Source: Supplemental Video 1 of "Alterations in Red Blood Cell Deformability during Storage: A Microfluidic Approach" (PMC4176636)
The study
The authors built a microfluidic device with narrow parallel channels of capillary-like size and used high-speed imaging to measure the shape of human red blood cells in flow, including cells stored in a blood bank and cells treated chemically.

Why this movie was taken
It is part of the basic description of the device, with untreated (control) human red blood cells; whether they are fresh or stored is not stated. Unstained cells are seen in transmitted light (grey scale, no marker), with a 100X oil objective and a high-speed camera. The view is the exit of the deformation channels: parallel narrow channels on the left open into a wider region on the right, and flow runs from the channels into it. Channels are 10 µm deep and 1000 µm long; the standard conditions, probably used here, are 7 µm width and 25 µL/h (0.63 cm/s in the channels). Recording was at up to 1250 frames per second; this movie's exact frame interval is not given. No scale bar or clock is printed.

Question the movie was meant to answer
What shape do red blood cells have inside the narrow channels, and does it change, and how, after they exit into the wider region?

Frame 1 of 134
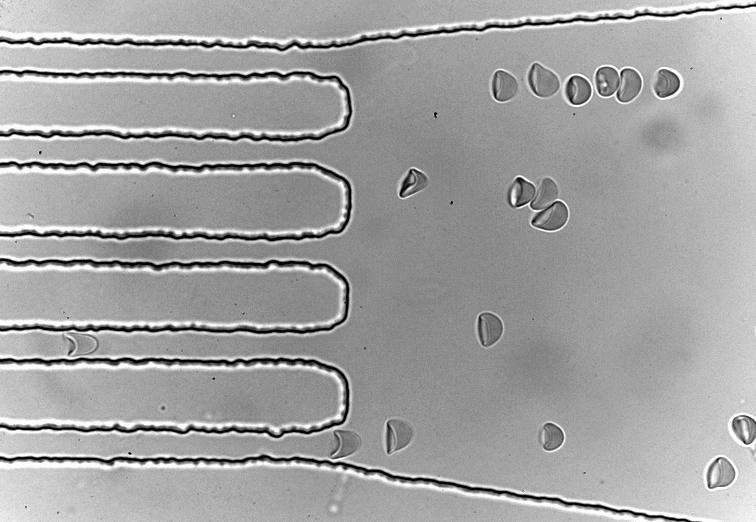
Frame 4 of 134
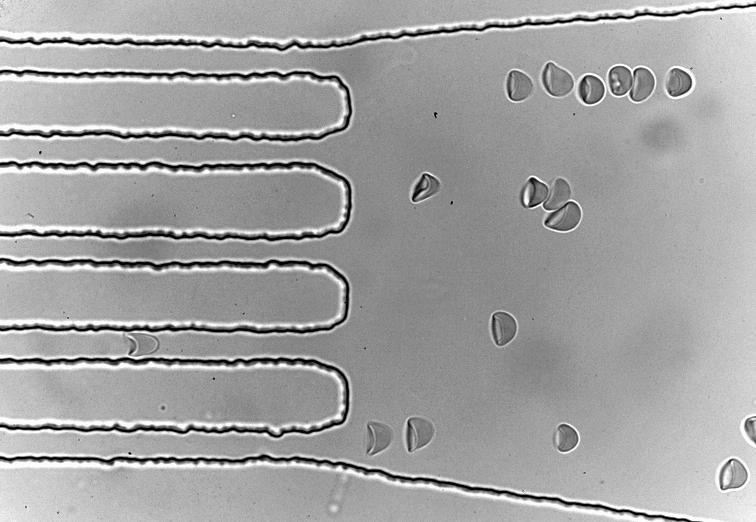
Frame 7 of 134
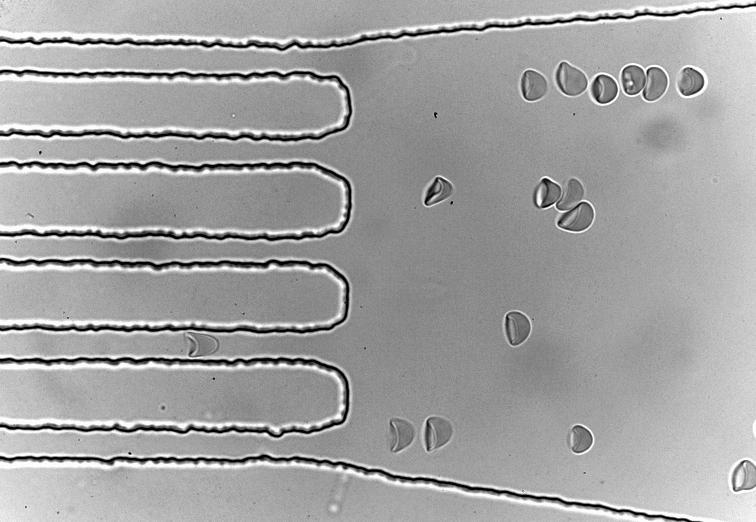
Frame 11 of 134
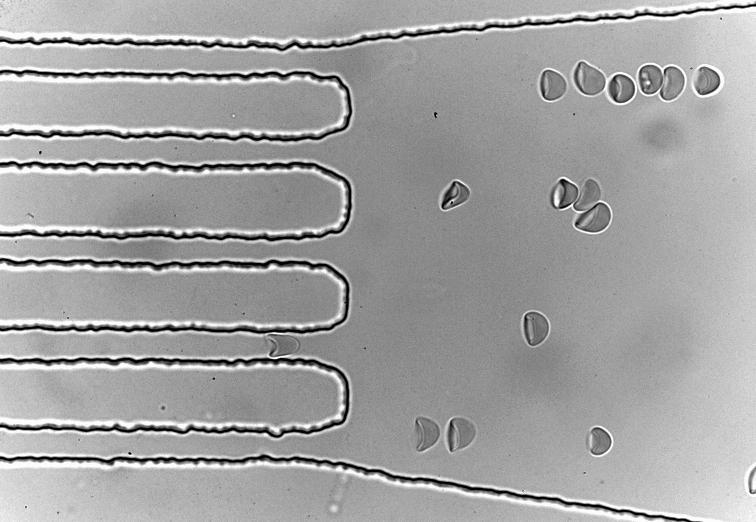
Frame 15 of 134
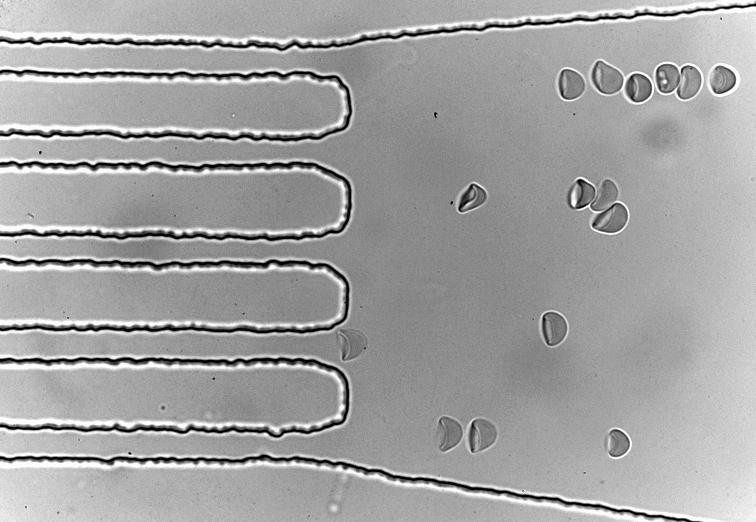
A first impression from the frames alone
The central channel delivers no cell, and neighbouring streams bend in as if it carries little or no flow. Seen: all five channels and both outer walls are in view. The four other channels all deliver cells, but none appears in the central channel or in a stream clearly its own. Cells from both inner channels veer toward its axis and then run nearly straight. Inference: in a uniform-depth chamber, lateral spacing between streams roughly measures the flow between them. Read roughly from the sheets, the downstream gap between the two inner streams is about a quarter of the chamber width. That is close to what four conducting channels and one silent channel would give. Five equal channels would put about two fifths there. A cell, debris or moulding defect may block the channel upstream. This would be a small model of capillary plugging, where neighbours take the flow. It would also raise velocity and shear in the open channels above the nominal value, which matters for deformability readings. The earlier notes saw the veering but did not tie it to an empty channel.

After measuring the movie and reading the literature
One silent channel bends its neighbours' blood-cell streams inward
In this one movie of red blood cells leaving five parallel microscopic channels, the middle channel carries almost no liquid, so cells leaving the two channels beside it swing in to fill the empty space.

The cause cannot be tested here: the upstream channel is out of view and the paper has no other movie. What can be tested is whether the middle of the five channels carries flow in this clip, and it carries almost none.

None of about 26 red cells uses the middle channel, while each of the other four delivers about six to eight. The pixel measure agrees: it finds cells in all four other channels and nothing above background in the middle one. Alone this is weak, since only about ten passages are seen inside channels and cells come in groups.

The stream shapes say more. In a viscous-flow model of the imaged walls, all 8 tracks from the two inner channels lie nearer to the silent-channel prediction than to five equal flows, whatever depth is assumed; typical errors are a few pixels against 23-38. All 7 cell-free specks followed from near the mouths, coming from the other four channels, agree. With flows left free, the middle channel's share is zero within error (bootstrap -6% to +2%).

One speck on the midline gives a separate test. It starts slowly beside the pillar at the silent mouth and speeds up to chamber speed, as expected where neighbouring streams drag still liquid along. Normal flow predicts a slight slow-down. It is a single particle, and its path shape alone does not favour the silent model.

Some results do not help. The ratio of cell speed in the channels to that in the chamber is nearer to five equal flows; cells lead the fluid by unknown amounts, so I give it little weight. The outer streams do not discriminate, 3 of 6. The model leaves 5-6 px unexplained.

Why the channel is silent is inference. Its visible end is open, so a blockage would lie upstream; debris, air or a moulding fault is at least as likely as a lodged cell. Calling it capillary plugging goes beyond the evidence. The reader's concern about raised shear also needs trimming. The schematic shows four arrays in parallel, so losing one of about twenty channels would raise flow in the rest by about 5%, not 25%, if all arrays are equal and channel resistance dominates. This was not measured.

The paper does not mention the silent channel, in its text or any of its six figures; Figure 2a shows a middle channel with cells. The nearest opened work already measures plugging of single microcapillaries by stored red cells (PMC7804960). What remains is a quality-control note on one movie: equal sharing among channels, assumed in the shear-stress formula, was not met in this array.

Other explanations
1. Normal flow but no cell entered by chance (about 2%). For: chance of none is about 0.8^10 = 11% on passages seen inside channels, 0.3% on all 26 if independent, but cells come in groups; the speed ratio is nearer this model. Against: 8 of 8 inner tracks misplaced by 23-38 px; wrong sign for the tracer's speed change.
2. Reduced but real flow above 5% (about 5%). For: at depth 70 the tracer's error at 5% is only 0.11, against a best of 0.07. Against: cell-path rms grows from 5.3 px at 0% to 7.2 at 10% and 10.9 at 20%; tracer error at 10% is 0.31-0.37.
3. Bend caused by chamber shape, inertia or cell interactions (under 2%). The walls are in the equal-flow model; single cells and cell-free specks bend alike. Inertia was not modelled.
4. Image artefact (under 1%). Wall wobble exists but the same measure shows cells in the other four channels.

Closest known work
Nearest opened: PMC7804960 (keyword passages): stored red cells in arrays of 32 parallel microcapillaries; plugging of individual capillaries measured as a fall in red-cell flow rate. Same: single channels of a parallel red-cell array out of service. Differs: plugging at 3 µm constrictions, read inside the channel. Left as new here: only that this published control movie contains a silent channel, and that it can be read from the downstream streams. Also opened by keyword: PMC6102238, blocked pores affect free neighbours in a ten-slit array, but colloids at fixed pressure and clog growth upstream; PMC5747476, occlusion feedback shares red cells among zebrafish microvessels, but transient and living; PMC9803713, clogging and total-flow decay in 165 parallel tapered channels. Reading relative flow from where streams meet is an existing approach in co-flow devices (PMC7142492, listing only, a check, not opened).

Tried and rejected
Channel-to-chamber speed ratio: came out nearer five equal flows; kept as evidence against but given low weight, because confined cells and chamber cells lead the fluid by different unknown amounts. Slow-particle candidate in channel 3 (6.75 px/frame): vanished on stacking. First detection threshold picked up walls; wall mask added. Three specks that are probably edges of a tracked cell (8, 9, 10) were left out of the speck comparison. Ranking fluxes among the four open channels: shifts with assumed depth, not claimed. Outer streams as a test: not discriminating. Pixel size and frame interval are not given, so depth was varied (40-70 px) and no absolute velocity is claimed.

